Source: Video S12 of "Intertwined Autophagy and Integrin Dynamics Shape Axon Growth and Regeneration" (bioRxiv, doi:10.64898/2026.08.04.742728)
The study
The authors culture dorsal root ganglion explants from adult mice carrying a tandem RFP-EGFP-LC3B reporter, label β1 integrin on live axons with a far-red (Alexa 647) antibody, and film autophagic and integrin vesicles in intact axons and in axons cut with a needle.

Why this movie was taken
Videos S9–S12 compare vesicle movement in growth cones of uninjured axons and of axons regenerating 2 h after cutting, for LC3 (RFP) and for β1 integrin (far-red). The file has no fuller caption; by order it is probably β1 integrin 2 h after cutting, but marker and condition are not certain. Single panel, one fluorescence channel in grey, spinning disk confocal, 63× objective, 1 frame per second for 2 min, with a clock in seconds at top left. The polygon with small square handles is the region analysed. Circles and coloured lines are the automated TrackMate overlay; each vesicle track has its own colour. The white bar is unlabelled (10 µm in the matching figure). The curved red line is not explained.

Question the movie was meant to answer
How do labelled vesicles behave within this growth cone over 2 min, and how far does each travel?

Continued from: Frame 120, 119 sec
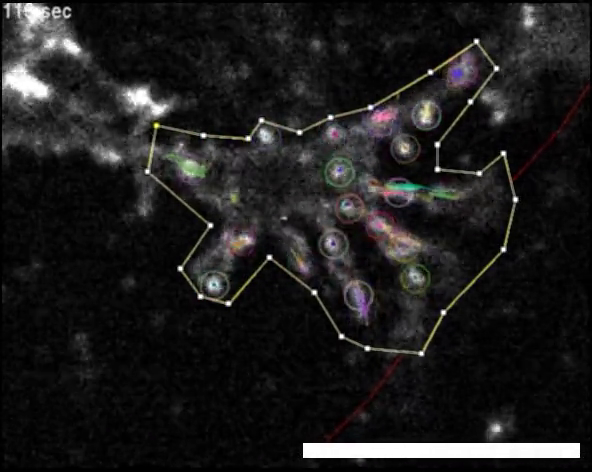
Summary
An adult sensory growth cone receives cargo from its shaft and grips matrix through integrins. The label is probably β1 integrin 2 h after cutting, so puncta could be endosomes or surface clusters. From 0 to 119 s, the cone kept most puncta in place at its margin, centre and projections. Many dimmed together near 16 s as the distal lamella brightened, which suits a focus shift better than departure.

One neck punctum clearly moved: shaftward at 16–24 s, slowly coneward to 43 s, back in one step at 44 s, coneward at 45–52 s, mostly paused until 73 s, then shaftward by 94 s, coneward by 97 s, shaftward by 116 s, and coneward again in the last two seconds. An endosome pulled alternately by dynein and kinesin fits best, though a slack tether is possible; either way it stayed at the neck. At 69–75 s a bright patch also ran inward along the short middle projection.

The membrane was livelier than the puncta. The longest projection bulged briefly at 15–30 s, then from about 69 s opened into two labelled edges, from about 0.45 to 1.3 µm at 99 s, and partly narrowed. The short middle projection opened at about 60–90 s and the one nearest the neck from about 105 s. Their base and tip puncta stayed put.

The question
Largely answered. Most labelled structures jittered within about 0.1 µm, if the bar is 10 µm. The neck punctum ranged over about 1.6 µm, with little net gain; frames at 0, 25, 44, 64, 94 and 116 s show its changing position. The patch covered about 1.4 µm. The longest drawn line spans about 3 µm but is several short tracks of different colours, no punctum was seen crossing it, and spots along it were detected simultaneously (66, 74–75, 81–83 and 97–99 s), so it is not one vesicle's journey. Interrupted tracks often reflect faint puncta near the detection limit. The two-edged projections show that part of the label outlines membrane, which favours surface integrin over LC3. The movie cannot say which puncta are endosomes, nor show an injury effect: in the companion Video S11 most bright puncta also hold their places, but that is a single cone.

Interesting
1. The neck punctum reversed repeatedly along one line. The neck may hold cargo through balanced motors on a microtubule; vesicles carrying both motors reverse in this way in a purified system [PMC10662051]. I am confident of the movement, moderately of the motor explanation. Test: film it with labelled microtubules and Rab11 or Rab7, and inhibit dynein acutely.

2. Peripheral puncta stayed fixed for two minutes, although rearward flow of about 0.08 µm/s, as in sensory growth cones [PMC4713067], would carry coupled structures micrometres. Puncta may be matrix-anchored, or flow may be slow here. I am confident of the immobility, unsure of the cause. Test: image actin speckles with integrin and paxillin, in TIRF, and strip surface antibody with acid.

3. Three projections widened sideways between fixed ends, at different times, so a shared focus change is unlikely. They may be spreading lamellipodial veils, swelling, or lifting locally through the optical slice. I am confident of the widening, unsure of the mechanism. Test: add membrane and actin labels, take fast z-stacks, and inhibit Arp2/3.

